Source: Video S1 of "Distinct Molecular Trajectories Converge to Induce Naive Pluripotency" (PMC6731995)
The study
The authors take mouse epiblast stem cells (EpiSCs), which represent the post-implantation, primed state, and reprogram them to naive pluripotency by switching on one driver gene at a time (Esrrb, Klf2 or activated Stat3). They compare how cells respond to each driver.

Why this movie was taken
It shows the initiation of reprogramming in EpiSCs carrying a doxycycline-inducible Klf2 transgene (iKlf2). Reprogramming is normally started by adding doxycycline and changing from FGF2/ActivinA medium to 2i plus LIF, the day after plating on fibronectin; the exact conditions for this movie are not given. It is a single grey panel that looks like phase contrast, with no fluorescent marker shown. The clock at lower right reads 36:00:00 in the first frame and 48:00:00 in the last (hours). Whether it counts from plating or from induction is not stated. There are about 16 distinct frames; no scale bar is visible.

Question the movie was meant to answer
How do iKlf2 cells look and behave during early reprogramming, including their shape, movement, number and survival?

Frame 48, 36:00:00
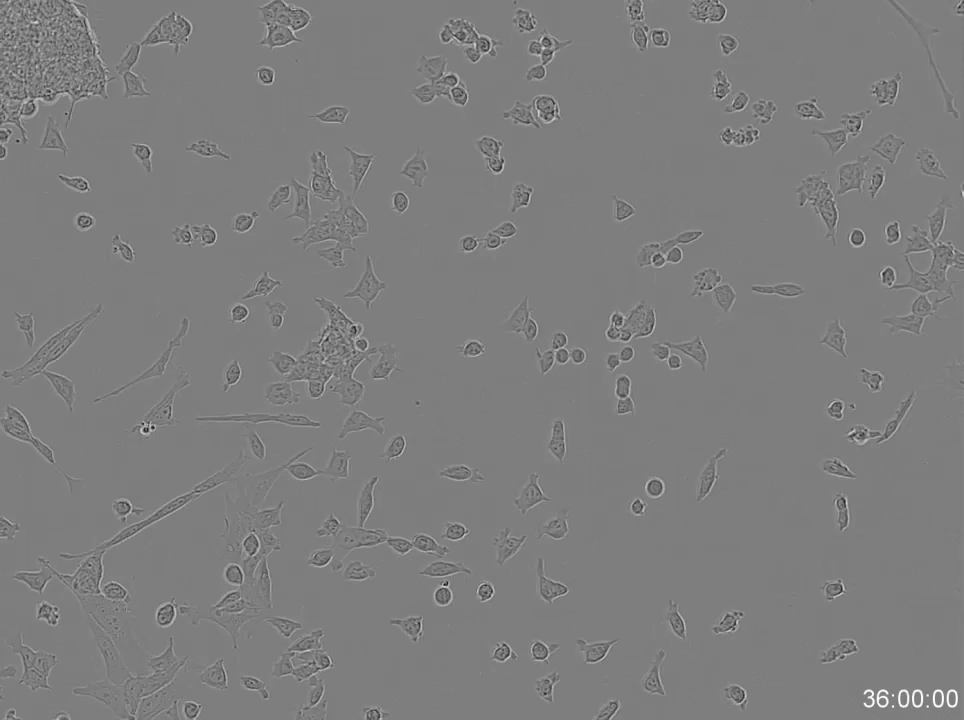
These are mouse epiblast stem cells, which model the post-implantation epiblast: they are pluripotent but primed to differentiate, and are normally kept so by FGF2 and Activin signalling as flat, cohesive epithelial colonies. Here they carry doxycycline-inducible Klf2, a naive-network transcription factor that feeder-free epiblast stem cells lack. In the usual protocol, 2i blocks MEK/ERK and GSK3 while LIF signals to Stat3, though weakly here because these cells have little LIF receptor. Without a driver gene, epiblast stem cells moved to 2i plus LIF died or differentiated, and with Klf2, Klf4 or Nanog about 0.1–1% converted (PMC3459098). The movie asks how cells move, divide and survive meanwhile.

At 36 h the population is sparse and strikingly mixed, so the cells are not behaving as one uniform epithelium. Most sit singly or in small groups, many with short pointed protrusions that suggest integrin-based grip on the fibronectin. Some are drawn out into long spindles, and a few spread into thin sheets, probably differentiating or migratory cells. One large, tightly packed colony and a smaller cluster retain strong cell–cell cohesion. One smooth, capsule-shaped cell with a slight waist is probably dividing, so some of the smooth round cells may be in mitosis; others may be loosely attached, and knobbly, blebbed cells may be dying or moving by blebs. Morphology alone cannot show which cells express Klf2 or are becoming naive.

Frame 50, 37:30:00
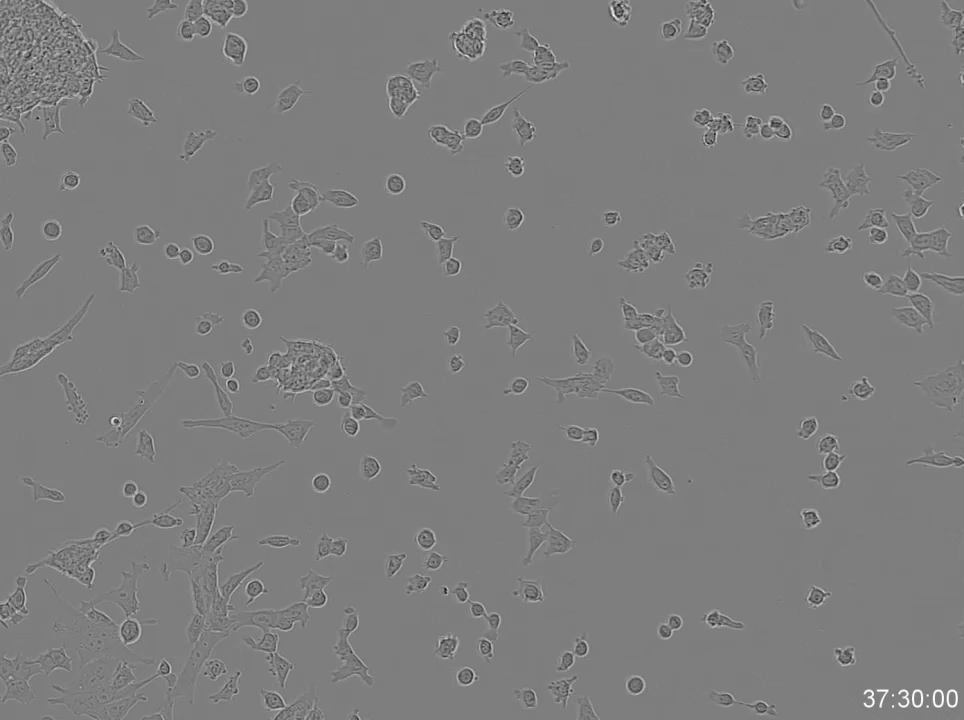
The cells are highly motile and keep remaking their contacts. Within 90 minutes most small cells have moved so far that few can be matched with confidence, while the large colony and several spindle-shaped and flattened cells stay near their earlier positions. Single cells probably make brief, weak grips on fibronectin, whereas colony cells are held by their neighbours.

The central cluster has pulled together: its ragged, spread outline is now a rounder, denser mound with rounded cells at its edge. Cadherin adhesion and actomyosin tension could drive this, as could cells joining or leaving. Compaction fits a shift toward naive-like colonies but does not prove it, since primed cells also cluster.

Closely paired small round cells suggest recent divisions, supporting mitosis for some of the rounded cells, although chance meetings remain possible. Blebbed cells are still common, yet debris has not obviously accumulated, so no wave of death is evident.

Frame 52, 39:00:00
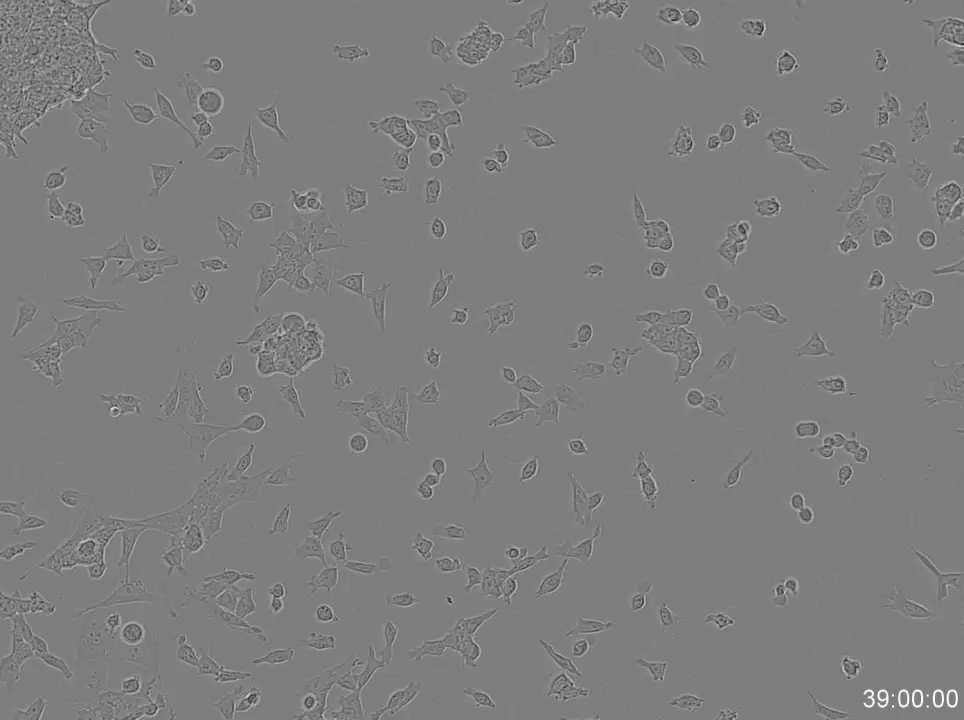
Many cells are regaining grip on the fibronectin: fewer are round or knobbly and more are small, angular and spread. Blebbing is therefore probably reversible for some of them, a contractile phase between adhesions rather than death, although untracked cells could have been replaced. Debris still does not build up.

Cohesion and spreading continue side by side. The central mound loses the trail of cells on one flank and becomes a tighter lobed cluster with smooth, bulging edge cells, while the sheet next to it stays flat and throws out pointed protrusions. Local differences in adhesion and tension could explain this; differing Klf2 levels are only a guess.

Long spindles are less stable than I said: two beside the flat sheets persist or lengthen for 45 minutes, then are gone, probably by retraction or breaking contacts.

One smooth cell has elongated into a blunt-ended capsule, as expected in anaphase, strengthening the case that some round cells are dividing.

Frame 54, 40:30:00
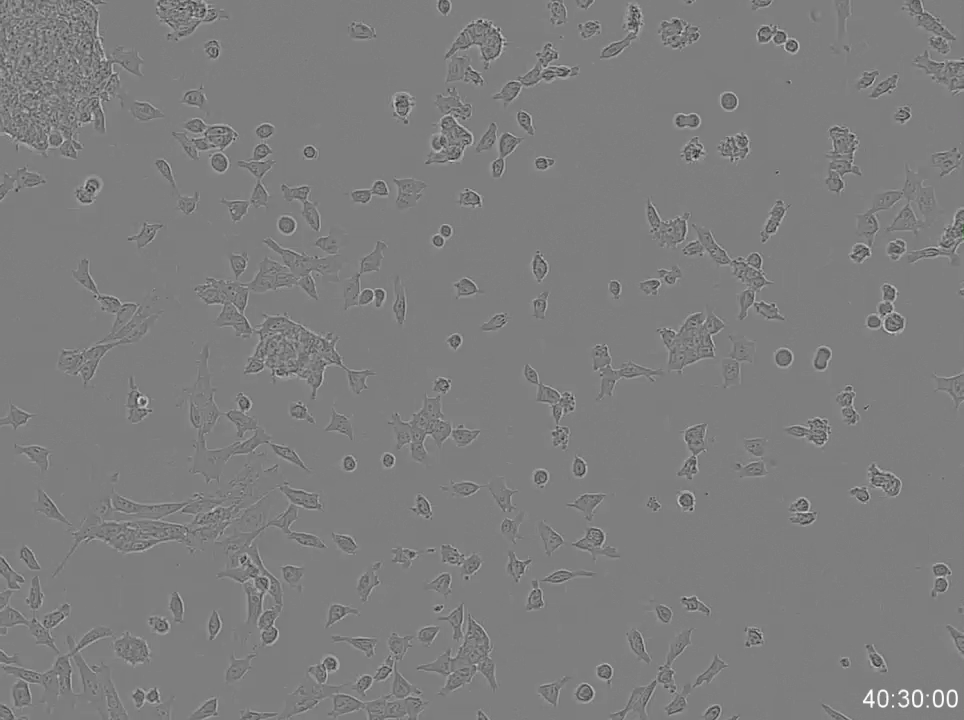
The central mound has reversed its compaction, which shows that cohesion here is dynamic. Within 45 minutes its smooth, bulging border becomes ruffled and blebbed, and by 40:30 the cells have flattened, with angular edges and pointed protrusions reaching toward neighbours. Relaxed cortical tension together with renewed integrin grip and actin-driven protrusion probably drives the spreading. The earlier compaction is therefore weaker evidence for a naive-like shift than I suggested, since it lasted only hours. The isolated cells, by contrast, look somewhat rounder again than at 39:00, so their flattening was partly transient.

Cell division is now clearer: two separate cells have a dumbbell shape with a pinched waist, as expected when an actomyosin ring divides a cell in cytokinesis. Some of the smooth round cells are thus cycling, so proliferation continues.

The large colony stays cohesive. Its lower corner, where flat cells lay against it at 39:00, is now filled, perhaps because those cells joined it; the rest of its margin has not clearly advanced once a small shift of the field is allowed for. The flat cells away from it draw into long, aligned strands, a migratory or differentiated-looking behaviour. Blebbed clusters persist without obvious debris build-up, so widespread death is still not evident.

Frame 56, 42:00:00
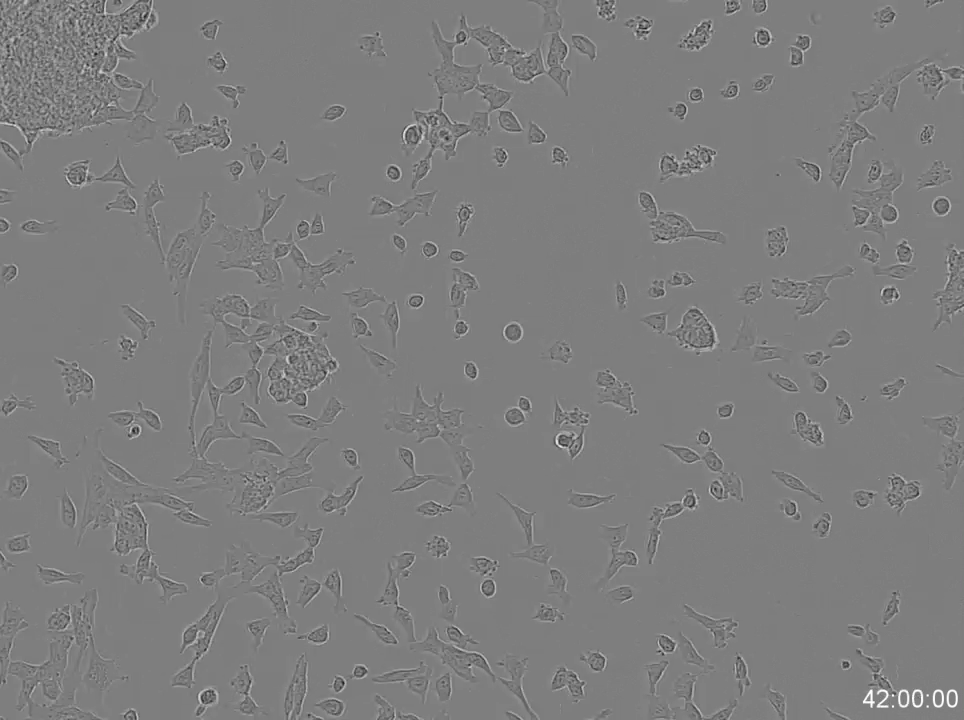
Cells here can switch from spreading to cohesion within about 45 minutes. The central mound keeps angular, protruding edges at 41:15, but by 42:00 its flank cells have rounded up and bulge from a denser core. A smaller cluster to its right goes from flat and angular, through lobed, to a smooth dome. Rising cortical actomyosin tension with cadherin adhesion probably drives both. As the mound has now compacted, spread and compacted again, this looks like reversible mechanics rather than steady progress toward naive colonies.

The large colony appears to grow partly by recruitment: a neighbouring cluster moves closer, then becomes continuous with its margin, while flat cells attach nearby.

The aligned strands hold until 41:15, then break into separate flat cells and a denser clump, so that organisation is also transient. One small refractile body stays beside a cell pair, probably a dead cell or fragment, but widespread death is still not evident.

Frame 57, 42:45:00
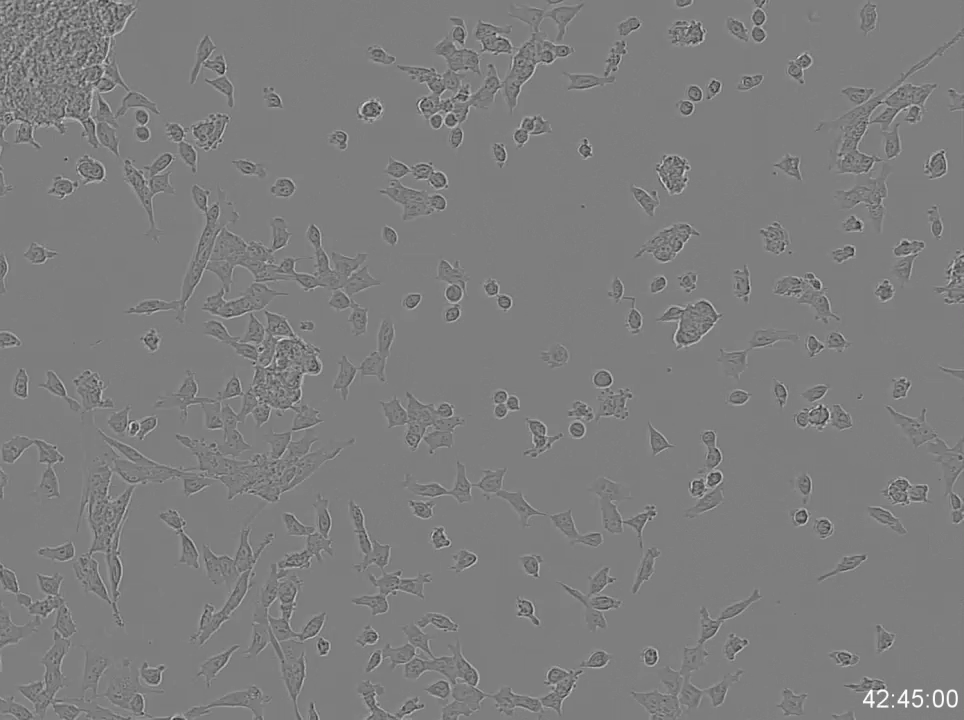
The cells are again mixing cohesion with elongation. Beside the central mound, a broad flat group appears to narrow into a long file of cells, with several nuclei in line, lying against the neighbouring sheet. Another flat group near the right edge sends out a very long, thin process. Actin-driven protrusion and traction along neighbours probably draw the cells out, so the strands lost by 42:00 can re-form within 45 minutes.

The mound keeps its dense core, but the bulging cells at its base give way to angular, spread ones. The smaller dome stays smooth and compact, so neighbouring clusters change tension independently. The large colony's smooth lower edge becomes ruffled, with protruding cells attached.

Two equal, smooth round cells now touch beside that colony, and similar pairs lie elsewhere; these are probably new daughters, though their divisions were not caught. The refractile body remains wedged between two cells, possibly dead material held by them, without wider debris build-up.

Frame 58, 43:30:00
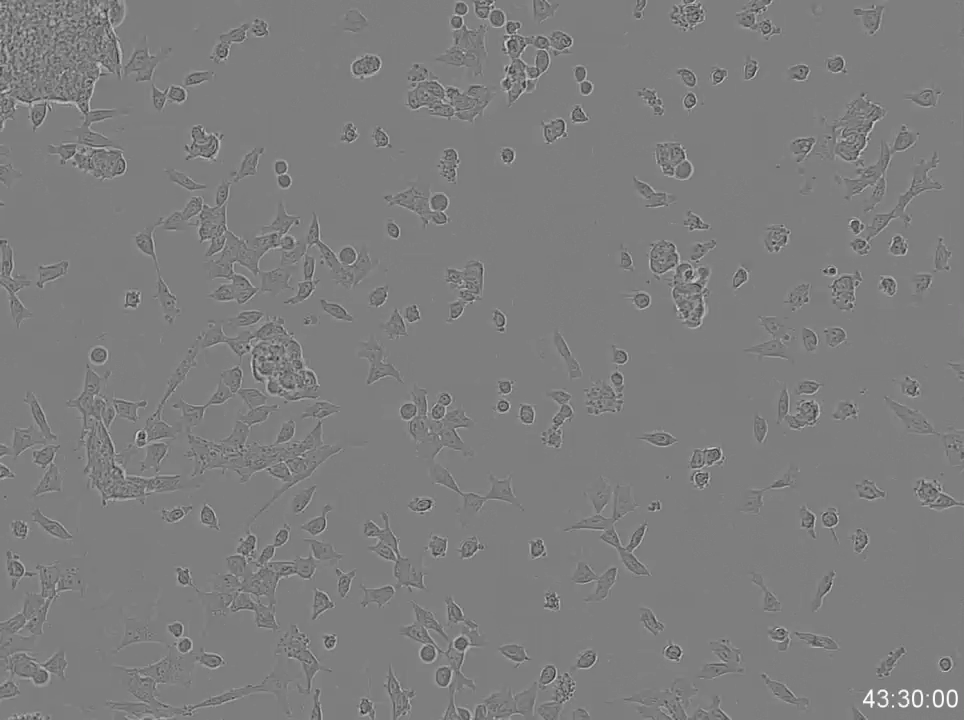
Tension is rising in the large clusters while the looser groups keep rearranging. The central mound rounds up again, its base drawn into a lobed mass with smooth, bulging edge cells, and the large colony's ruffled lower edge becomes smooth and taut, with only a few spindle-shaped cells still attached. Cortical actomyosin pulling on cadherin junctions probably drives both. The smaller dome does the reverse: a lobed, blebbed cluster now occupies its place, beside a rounder one, so cohesion is still set locally.

The long file of cells has broken up into a clump and separate cells, and the long process near the right edge is gone, its group denser. Meanwhile a new strand links the mound's flank to cells below, and two cells beside the former file stay joined by a thin tether, either a stretched contact or a late division bridge.

Several large, smooth spheres, one beside the strand, are probably mitotic. The refractile body persists, but debris is still not accumulating.

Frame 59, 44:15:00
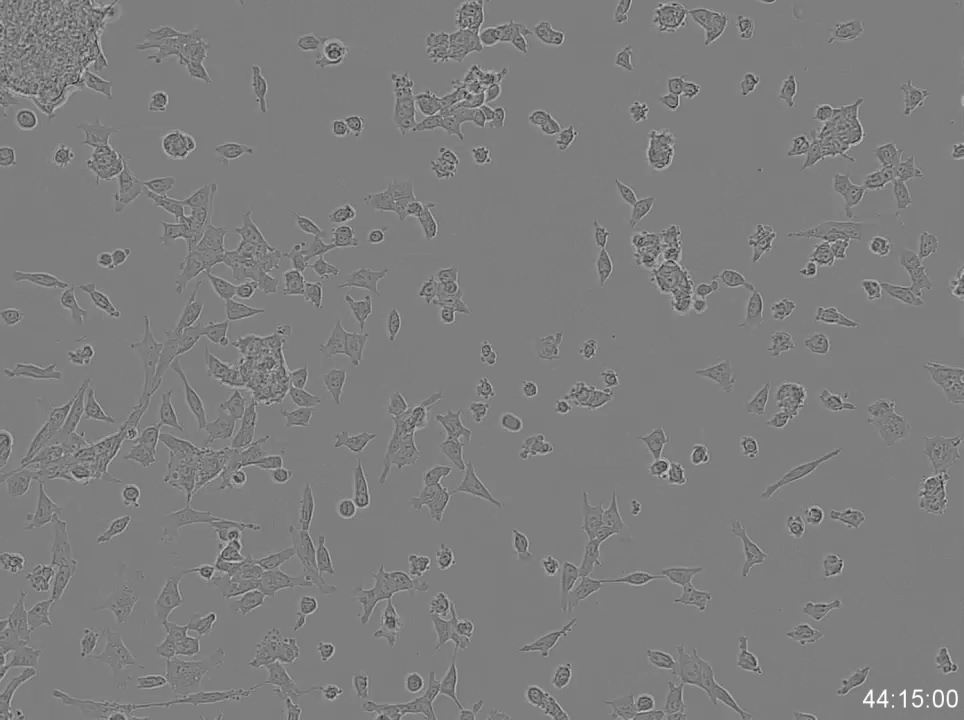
The cells are spreading and linking up again, so the rise in tension at 43:30 was brief for the central mound. Its smooth, bulging edge cells have given way to a flatter mass with a ragged border and angular cells around its base, suggesting that cortical tension fell and integrin grip returned. This is another reversal, still without steady progress toward domed, naive-like colonies. The large colony differs, keeping a dense, cohesive body with only a few cells at its margin.

The strand on the mound's flank has thickened into a multicellular bridge between the flat group above and the sheet below, probably as cells crawl along one another. The tethered pair is no longer recognisable, so whether that was a division bridge remains open.

Where the large sphere stood beside the strand there is now a small blebbed group. Blebbing daughters after mitosis would fit, but so would a dying cell or a newcomer. The refractile body persists within the strand, without wider debris build-up.

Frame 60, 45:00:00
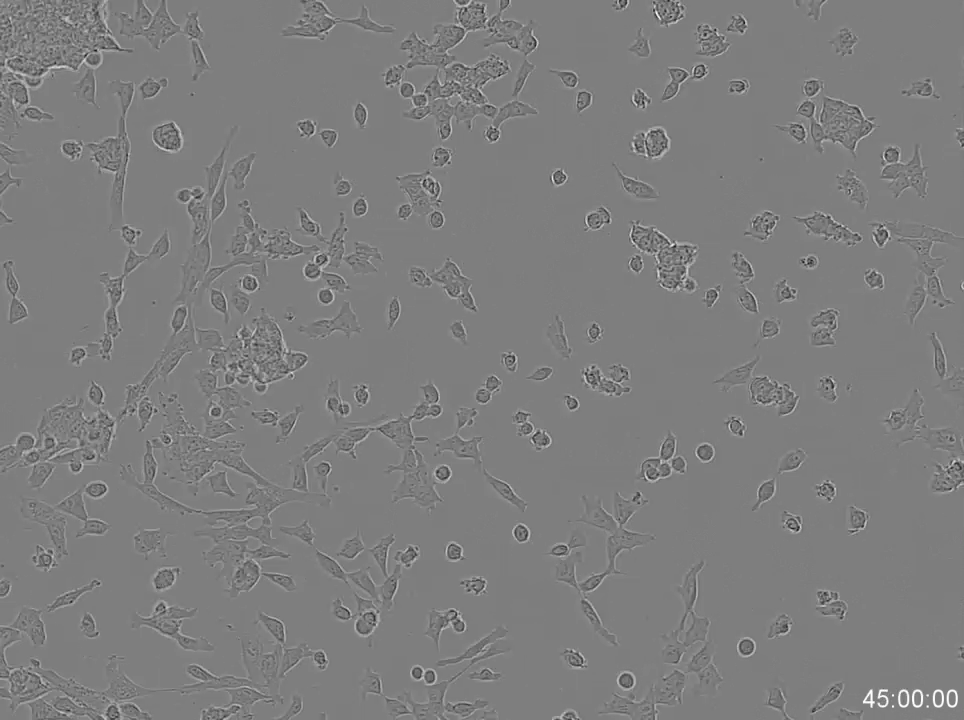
The cells are shifting from broad sheets into long, aligned files. The flat group above the central mound has narrowed into a column of end-to-end cells running to the tissue below, so the bridge seen at 44:15 lengthened rather than breaking. A second, looser chain now lies parallel to it, near a very long spindle-shaped cell. Traction on fibronectin and crawling along neighbours probably align them, which looks more migratory or differentiated than naive-like.

Other groups contract meanwhile: the flat group next to the column becomes a narrow, ruffled clump. The mound regains smooth, bulging cells at its base, a renewed local rise in tension. The large colony keeps a smooth, taut lower edge, so it remains under tension as one cohesive body; a few round or flat cells lie just outside it, but whether they left it cannot be told.

Near the lower edge, two equal round cells now touch where a single smooth sphere lay, probably a division across this interval. The refractile body is no longer recognisable, but debris remains sparse.

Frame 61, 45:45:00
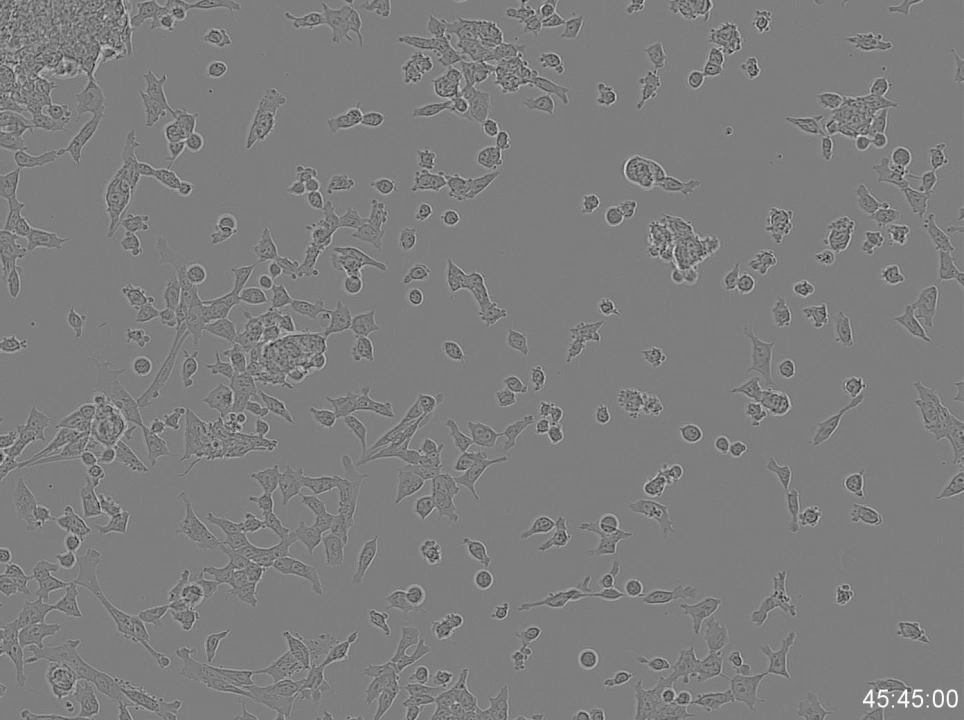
The cells are trading long files for a branched network. The column beside the central mound has shortened and partly come apart: its upper cells now form a flat, angular group, with one long spindle-shaped cell reaching toward the tissue below. The looser parallel chain is gone, leaving a few separate, blebbed cells nearby. Weak end-to-end contacts probably fail when cells pull in different directions, so the alignment I stressed at 45:00 was again temporary.

The mound keeps a dense core, but one border is now smooth and drawn toward angular neighbours, as though tension passes between them through junctions. Below the former column, the ruffled sheet now contains a compact, rounded core with elongated cells fanning from it. Local contraction and outward traction therefore appear to coexist, although cells may also have joined.

The large colony keeps a dense body of about the same breadth, but its lower flank loosens: flat cells spread out from it, joined by a strand of cells that leads back to its edge. Cells crawling out of the colony or arriving at it would both explain this. Smooth round cells and touching pairs persist, consistent with continued division; debris remains sparse.

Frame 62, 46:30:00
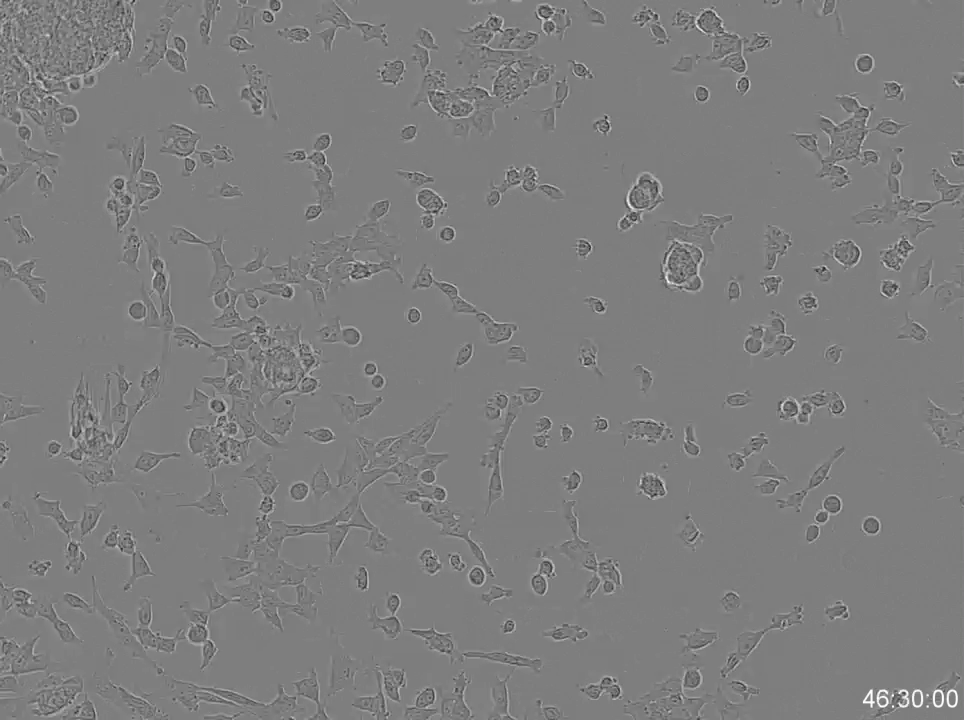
The central mound is relaxing while other groups contract, so tension is still set locally. Its smooth, taut border has given way to a flatter, ragged mass ringed by angular cells, and cells above it have spread into a thin sheet. Weaker cortical contraction with renewed integrin grip would explain both. Beyond the mound's base, the flat ruffled group has instead drawn into a bulging clump. The dome farther right has changed from a blebbed cluster to a smooth, dense one with a flat sheet attached, and a second, smaller smooth dome lies just above it. These two are the most naive-like shapes in the field, but shape alone does not show their state.

The rounded core in the sheet below the former column has been replaced by narrow cells with long, parallel spikes, probably protrusions or retraction fibres, so that contraction was brief too. End-to-end cells again form a file with a thin tail where the column stood.

The large colony has lost its strand of cells and its free margin is smooth, but a loose fringe of flat and round cells stays on its lower flank, so cohesion differs along one colony. Large smooth spheres and a new touching pair near the mound fit continued division, though the pair's origin was not caught. Debris remains sparse.

